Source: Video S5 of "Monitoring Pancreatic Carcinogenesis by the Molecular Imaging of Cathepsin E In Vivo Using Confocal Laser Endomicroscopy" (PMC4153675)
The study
The authors implant the carcinogen DMBA in the pancreatic tail of male SD rats to induce precancerous lesions and pancreatic ductal adenocarcinoma, and test whether a fluorescent probe activated by the protease cathepsin E (CTSE), viewed by confocal laser endomicroscopy, can be used to follow the disease in living animals.

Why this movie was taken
It is one of a series of six, from normal pancreas to 150 days; this one is day 120 after DMBA. Probe B (fluorescein-labelled peptide on polylysine, quenched until CTSE cleaves it) was injected intravenously; 72 h later, under deep anaesthesia, a handheld micro probe was inserted through a small abdominal incision to scan the lesion surface and interior layer by layer. Excitation 488 nm, detection 505–585 nm. Single oval field shown in blue to cyan; the colour scale is not explained. Printed clock about 1.5 to 5.5 s; scale bar 20 µm.

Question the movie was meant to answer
How is activated CTSE probe signal distributed in the pancreatic tissue at this time point, and how bright and how uniform is it?

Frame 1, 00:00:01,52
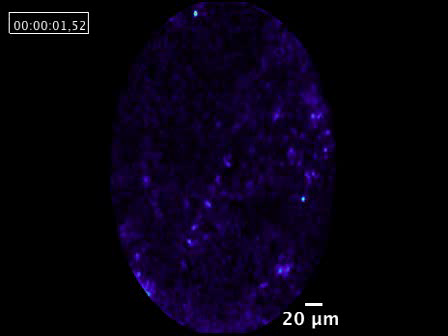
The tissue is rat pancreatic tail 120 days after DMBA implantation, where carcinogen-exposed epithelium may carry precancerous lesions or ductal carcinoma within stroma and infiltrating immune cells. Cathepsin E is an aspartic protease of endosomal compartments; in other work it is weak in tissue beside pancreatic cancers, raised in the cancers, and proposed as an early marker of PanIN lesions (PMC12650638). Cells probably take up the polylysine probe by endocytosis, and cathepsin E then cuts the peptides and frees fluorescein from quenching. With 72 h since injection, the signal reports accumulated cleavage and retention of product rather than enzyme activity at this instant.

At this site, activated probe is sparse and patchy: most tissue stays near background, while scattered foci a few micrometres across shine above it. That size fits vesicle clusters or parts of single cells better than whole glands. The strongest area is a patch cut off by the field margin, so its full extent is unknown. Foci are frequent along the opposite flank, several form a loose oblique row through the centre, and one cluster roughly 20 µm wide could be one cell or a few neighbours. The row might follow a duct, vessel or stromal strand, but no structural label shows which. Macrophages, which also hold cathepsin E in endosomes (PMC3855462), other proteases and autofluorescence remain possible sources, so these foci cannot yet be called neoplastic cells.

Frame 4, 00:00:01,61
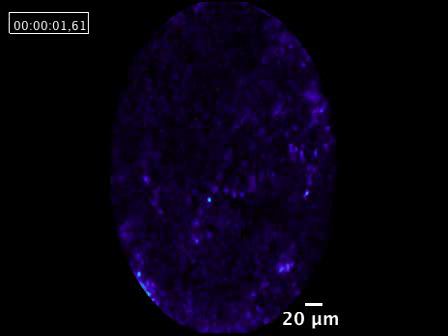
The lesion is probably shifting and deforming slightly under the probe tip, bringing a somewhat different slice of tissue into focus; cathepsin E activity itself need not have changed. In about 0.09 s, the brightest focus on the flank and the foci of the central row seem to move roughly 5–7 µm in the same direction. That is tens of micrometres per second, far faster than cell crawling or endosome transport, while the left-hand focus barely moves, so the tissue is not shifting as one rigid sheet. Breathing, pulse or the operator's hand could drive this.

One central focus brightens, a bright focus at the field margin disappears, and faint puncta emerge beside the row. Cleavage product accumulated over 72 h is unlikely to appear or clear this quickly, although a labelled cell carried by blood could vanish. The 20 µm cluster persists, favouring a resident cell or group. The row loses its upper member, weakening its reading as one continuous duct or vessel. Overall signal stays sparse and uneven.

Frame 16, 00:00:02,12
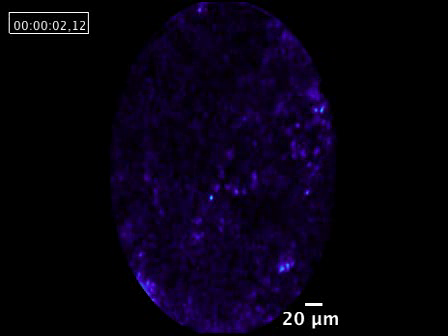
The tissue holds almost still for about 0.4 s, so the labelled foci can be read as resident structures, probably probe product held in endosomes or lysosomes. The central focus, its neighbouring puncta and the 20 µm cluster all persist, which argues against cells carried by flowing blood. By 2.12 s the central focus and nearby puncta have shifted together by about 2–4 µm, while the flank focus moves less, so the tissue again deforms unevenly. An anaesthetised rat's heart would typically beat two or three times during the still spell, making pulse a less likely driver than breathing or the operator's hand, though compression could hide small shifts.

The faint puncta noted earlier now form a clearer arc, spaced roughly 8–20 µm apart. That could mean a vesicle group in each of several neighbouring cells, perhaps around a small duct or acinus, or along a capillary. Along the flank, a pair of foci brightens gradually as a focus near the opposite margin fades, more likely a changing optical section than new cleavage.

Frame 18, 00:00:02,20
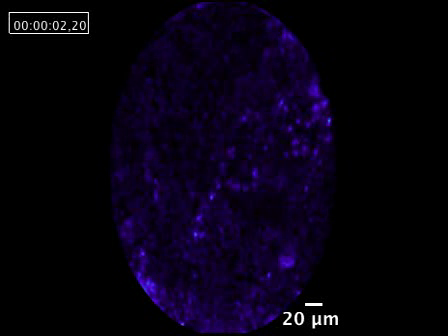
The lesion slides and tilts again under the probe, so a slightly different slice of the same labelled cells comes into view. In about 0.08 s the flank foci and the 20 µm cluster move roughly 4–5 µm in the same direction, while the central focus moves only about 1–2 µm. The flank now leads, the reverse of the earlier shift, which suggests that different parts of the soft tissue give way at different moments.

The cluster loses its separate bright puncta and becomes one dimmer patch, as if its vesicles had left the focal plane while the cell or cell group stayed, though compression may smooth such detail. The central focus also dims, but two foci below it brighten. Opposite changes within one interval argue against general bleaching or probe loss.

These foci now line up again over about 60 µm, so the earlier doubt about a continuous row looks too strong: a duct, capillary or stromal strand remains plausible, though unproven.

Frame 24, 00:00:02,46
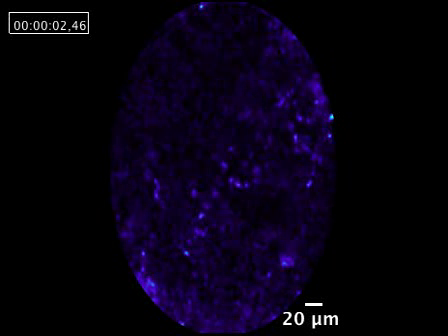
The tissue settles after another quick slip, and more labelled vesicle groups come into the optical section. By 2.29 s the arc, the neighbouring row and the flank foci have shifted roughly 3–6 µm the same way, while the left-hand focus and the 20 µm cluster barely move; positions then hold to 2.46 s. Because signal still rises and falls among neighbouring foci, a change of depth explains this better than new cleavage.

The arc sharpens into foci about 10 µm apart curving around a dark centre roughly 30 µm across. That spacing and size would suit vesicles in adjacent cells around an acinus or small duct, strengthening that guess without identifying the cells. The former central focus dims, but a bright focus appears beyond the row's lower end, so the alignment now spans about 75 µm. A punctum returns in the cluster, supporting the idea that its vesicles had only left focus, though compression may contribute. Activated signal remains sparse and uneven.

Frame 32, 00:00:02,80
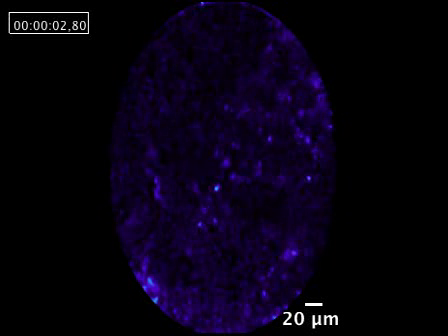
The lesion rests for about 0.17 s, then slips again in two steps, so labelled cells move through the optical section faster than enzyme activity is likely to change. From 2.63 to 2.80 s the 20 µm cluster travels roughly 10 µm and the central foci about 5–8 µm the same way, while the left-hand focus barely moves.

One faint punctum in the central row brightens stepwise as it moves, becoming the strongest focus there. Meanwhile the row's bright lower end and a bright focus at the margin drop out. Vesicles holding cleaved probe are probably entering and leaving focus.

The arc loses most of its lower foci. An acinus cut at another level could do this, but so could a chance grouping of scattered cells, so the earlier acinus or duct reading now looks less secure. The cluster survives a larger displacement, further supporting a resident cell or group. Overall signal remains sparse and uneven.

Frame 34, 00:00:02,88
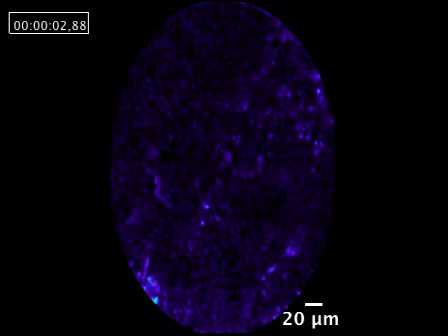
The lesion slips once more in about 0.08 s and a neighbouring depth comes into focus, again too quickly for probe cleavage to explain the change. The arc and the flank now move most, roughly 6–7 µm, while the lower central foci shift about 3 µm the same way and the 20 µm cluster only 1–3 µm, so the tissue is shearing rather than sliding as one block. The left-hand structure moves only about 1 µm. The strongest central focus fades and a bright flank focus falls almost to background, while the focus just below the central one brightens and another flares higher on the flank, so vesicle groups at slightly different depths are probably trading places in the section.

A faint curve of signal returns along the lower side of the arc, partly closing it around a dark centre about 30 µm across. This makes an acinus or small duct somewhat more plausible than at 2.80 s, though a chance grouping is not excluded.

The left-hand focus now looks like a thin, bent strand about 40 µm long, so it may be a stromal cell, capillary edge or autofluorescent fibre rather than one vesicle group.

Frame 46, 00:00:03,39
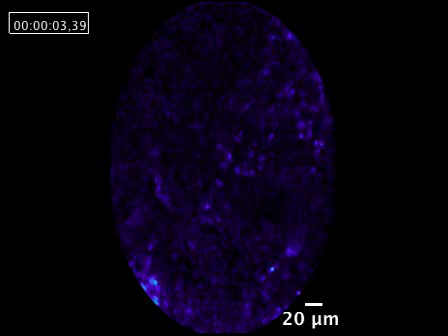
The tissue comes to rest for about 0.5 s, the longest pause so far: the 20 µm cluster, central focus and flank foci stay within about 2 µm. The pause again makes heartbeat an unlikely driver, leaving breathing or the operator's hand. Most changes come in the first 0.1–0.2 s, as the focus that flared high on the flank at 2.88 s fades and the lower central focus drops out, probably because the focal depth is still settling. The flank focus that had fallen almost to background by 2.88 s stays faint but visible.

The arc's lower side then resolves into several puncta roughly 9 µm apart and persists, so it is a resident arrangement, consistent with vesicle groups in neighbouring cells around an acinus or small duct. However, a faint punctum also appears within the supposedly dark centre and stays there, so calling that centre dark was too simple; it may contain cells rather than an open lumen.

One punctum beside the cluster gradually brightens while the central focus dims late, again more like small depth shifts than new cleavage. Overall activated signal remains sparse and uneven.

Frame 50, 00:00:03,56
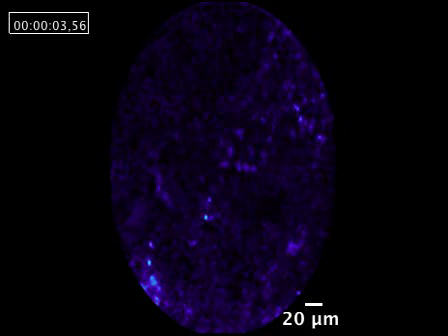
The lesion ends its pause in two stages: first the optical section changes depth, then the tissue slips sideways. By 3.48 s positions barely change, but the central focus blurs out while two flank puncta brighten. By 3.56 s the arc, the flank foci and the 20 µm cluster have shifted roughly 4–7 µm the same way, while the left-hand strand stays nearly fixed.

A strong focus now appears in the central row as the bright punctum beside the cluster vanishes, so vesicles holding cleaved probe are probably entering and leaving focus. Beyond the strand's lower end, two faint puncta brighten stepwise in line with a steady bright patch at the margin. Their spacing of about 20 µm could mark separate cells along a duct, vessel or stromal strand.

The arc's lower side flattens into puncta only about 6 µm apart, too close to assume one per cell as I did earlier; single cells may hold several vesicle groups. An acinus remains unproven.

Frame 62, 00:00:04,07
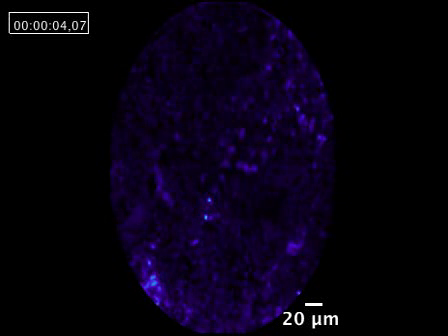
The lesion rests again for about 0.5 s, with the central foci, arc and 20 µm cluster holding within about 2 µm. Slips have come near 1.6, 2.2, 2.8 and 3.5 s, separated by quieter spells. That spacing of about 0.6–0.7 s is close to the 88 breaths per minute taken as average for freely breathing anaesthetised rats (PMC5269405), so breathing could trigger the slips and hand tremor is less likely. Every slip has carried the tissue the same way, however, about 30 µm in all for the arc, with no return stroke. Breathing alone should swing tissue back and forth, so the tissue is probably also being dragged steadily past the probe and letting go in steps.

Even at rest, labelled vesicle groups change unevenly. One flank focus softens within 0.1 s, and the two foci beyond the strand dim over the pause. The upper central focus brightens while its neighbour 20 µm away stays bright. Slow settling in depth probably explains this better than bleaching or new cleavage.

The marginal patch I called steady now splits into smaller puncta, so it may be packed vesicles or several labelled cells. The arc's lower puncta partly merge into a band about 22 µm long, which could be one elongated cell, though compression may blur them together. Overall signal remains sparse and uneven.

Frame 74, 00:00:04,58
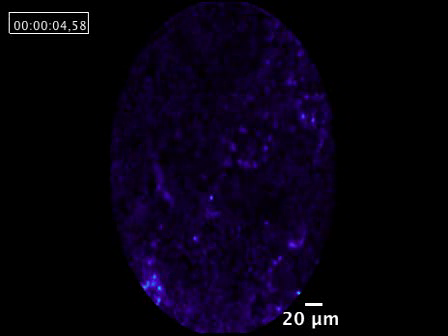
The lesion stays still for about 0.3 s more, then leaves its rest in the same order as at 3.48 s: depth first, then sideways. By 4.41 s the lower central focus has faded with neighbours in place; by 4.58 s the arc, central foci and 20 µm cluster have slipped only about 2–4 µm together, while the left-hand strand moves about 1 µm. This slip comes about 0.9 s after the last, so the 0.6–0.7 s breathing rhythm I proposed is less secure, though breathing can be irregular.

The new optical section shows the arc as an almost closed ring of puncta about 40 µm across, with much weaker signal inside. That strengthens an acinus or small duct, without proving one. The lower band separates into beads, so I should not have favoured one elongated cell.

The 20 µm cluster thins to a hook, perhaps vesicles along one side of a cell. Beaded puncta appear beside it, probably other vesicle groups entering focus. Activated signal remains sparse, brightest in the marginal patch.

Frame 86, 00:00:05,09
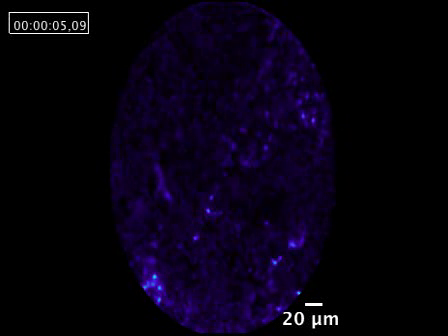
The lesion rests again for about 0.5 s: the central foci, flank foci, 20 µm cluster and left-hand strand all hold within about 2 µm. Labelled vesicles nevertheless keep trading brightness, which a slow drift in depth would explain. The upper central focus dims while the one about 16 µm below it sharpens from a smear into a bright point from 4.67 s onward. Opposite trends in such close neighbours fit neither bleaching nor a general rise in cathepsin E cleavage.

The ring persists through the pause. Its far-side punctum dims by about a fifth, mostly in the first 0.1 s, and its lower beads blur together, but its two sides and base stay about twice as bright as its centre. It is therefore a lasting arrangement rather than a momentary coincidence of focus, which keeps an acinus or small duct plausible, although no label identifies its cells.

Beside the cluster, one bead brightens sharply in the last 0.08 s, perhaps as its vesicles enter focus, though compression may exaggerate the jump. The marginal patch stays brightest and keeps its separate puncta, consistent with resident, probe-loaded cells.

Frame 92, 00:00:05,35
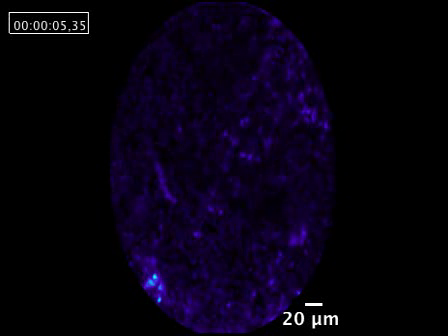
The lesion ends its rest with another slip in the now familiar order, depth first and then sideways. At 5.18 s the lowest central focus dims while its neighbours hold position; by 5.35 s the central foci, arc and 20 µm cluster have moved roughly 3–5 µm the same way, while the marginal patch moves only about 1 µm. This slip follows the last by about 0.7 s, so a somewhat irregular breath could still be the trigger. It goes in the same direction as all the earlier slips, however, so breathing alone does not explain the travel.

The upper central focus and the bead beside the cluster are lost, and the cluster blurs into haze. A flank focus flares at 5.26 s and is gone by 5.35 s, too brief for new cleavage and better explained by vesicles crossing the focal plane. The arc's lower band separates into beads again. Puncta still lie on its sides and far side, but with wide gaps, so an acinus stays plausible and unproven.

The left-hand strand sharpens into a smooth, even line about 50 µm long, favouring a fibre, slender stromal cell or capillary edge over clustered vesicles. The marginal patch remains brightest, so activated signal is still sparse and uneven.

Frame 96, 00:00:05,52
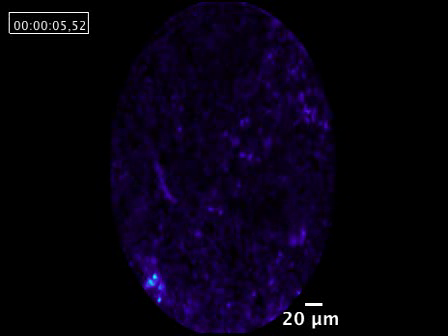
The lesion settles after its last slip: over about 0.17 s the arc, central foci, 20 µm cluster, left-hand strand and marginal patch stay within about 1–2 µm. Labelled structures still change brightness a little, probably through small depth shifts. Between the arc and the upper flank, one punctum fades to about half its displayed brightness by 5.43 s while its neighbours hold, which argues against general bleaching; no comparable new punctum replaces it. The lowest central focus dims slightly, and the arc's upper-left punctum weakens while its other puncta persist, so the arrangement is resident but an acinus remains unproven.

The cluster's haze resolves into two lobes, again suggesting that its vesicles had merely left focus, though compression may contribute.

Activated signal stays weak across most of the tissue and strongest in the marginal patch, indicating uneven accumulation of cleaved probe. These frames cannot tell neoplastic epithelium from macrophages, other proteases or autofluorescence.

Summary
The probe stays quenched until proteases, chiefly cathepsin E, cut its peptides. Cells probably take it up by endocytosis, so the signal 72 h after injection reports accumulated, retained product. At 1.52 s most of this day-120 tissue lies near background, with scattered foci a few micrometres across that probably mark groups of endosomes or lysosomes. The foci flicker over tenths of a second as the tissue slips under the probe, most likely through changes in depth rather than new cleavage.

Slips come near 1.6, 2.2, 2.8, 3.5, 4.5 and 5.2 s, all in one direction, with still spells between. From 1.52 to 5.52 s the arc and flank travel roughly 40 µm, the 20 µm cluster and central foci about 30 µm, the left-hand strand about 15 µm and the marginal patch about 6 µm. The tissue therefore shears, moving least near the patch. Breathing alone should carry tissue back and forth, so stick-slip under a steady drag fits better, perhaps triggered by breaths: the mean spacing of about 0.7 s is near the 88 breaths per minute reported for freely breathing anaesthetised rats (PMC5269405). The marginal patch is the brightest area from the first frame.

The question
The movie answers this partly. Activated probe is sparse and patchy at this site: weak over most tissue, stronger in small foci along one flank and around the centre, and strongest throughout in the marginal patch opposite that flank. The unevenness persists from 1.52 to 5.52 s although individual foci come and go. Across the series, typical signal here is well above the normal-pancreas movie but below day 90; the bright share of the field matches day 90 and is about an eighth of that at day 150. Display ranges are unexplained and each movie shows one small site, so this neither proves nor excludes a steady rise. The field, drawn about 260 by 390 µm, cannot represent the whole lesion. Image grain is stretched along the field's long axis too, so lengths along it may be overstated by up to about half. The movie cannot prove that cathepsin E made the signal, or identify neoplastic cells.

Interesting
1. Puncta form an almost closed ring about 40 µm across at 4.58 s. Its sides and base recur in every rest from 2.3 s onward while it is carried across the field, so it is a resident structure. It could be an acinus or small duct whose cells hold cleaved probe, or a lasting but unrelated grouping of cells. Confidence is moderate that it is one structure and low for its identity; a depth stack, then histology of the same site with cytokeratin 19, amylase and cathepsin E staining, would test it.

2. The strand, irregular at 3.39 s, becomes a smooth line about 50 µm long by 5.52 s while tissue farther from the patch slides past it. It could be an autofluorescent elastic fibre pulled taut by the shear, a capillary edge or a stromal cell, or it may simply have come into focus. Confidence is low; imaging without probe, plus elastin and vessel stains, would separate these.

3. The marginal patch holds several bright puncta within about 30 µm and is cut off by the field margin. It could be neoplastic epithelium or probe-loaded macrophages, since macrophages also hold cathepsin E (PMC3855462). I am fairly sure that it is resident, but not what it is; CD68 and cytokeratin co-staining, an uncleavable control probe and a cathepsin E inhibitor would help.

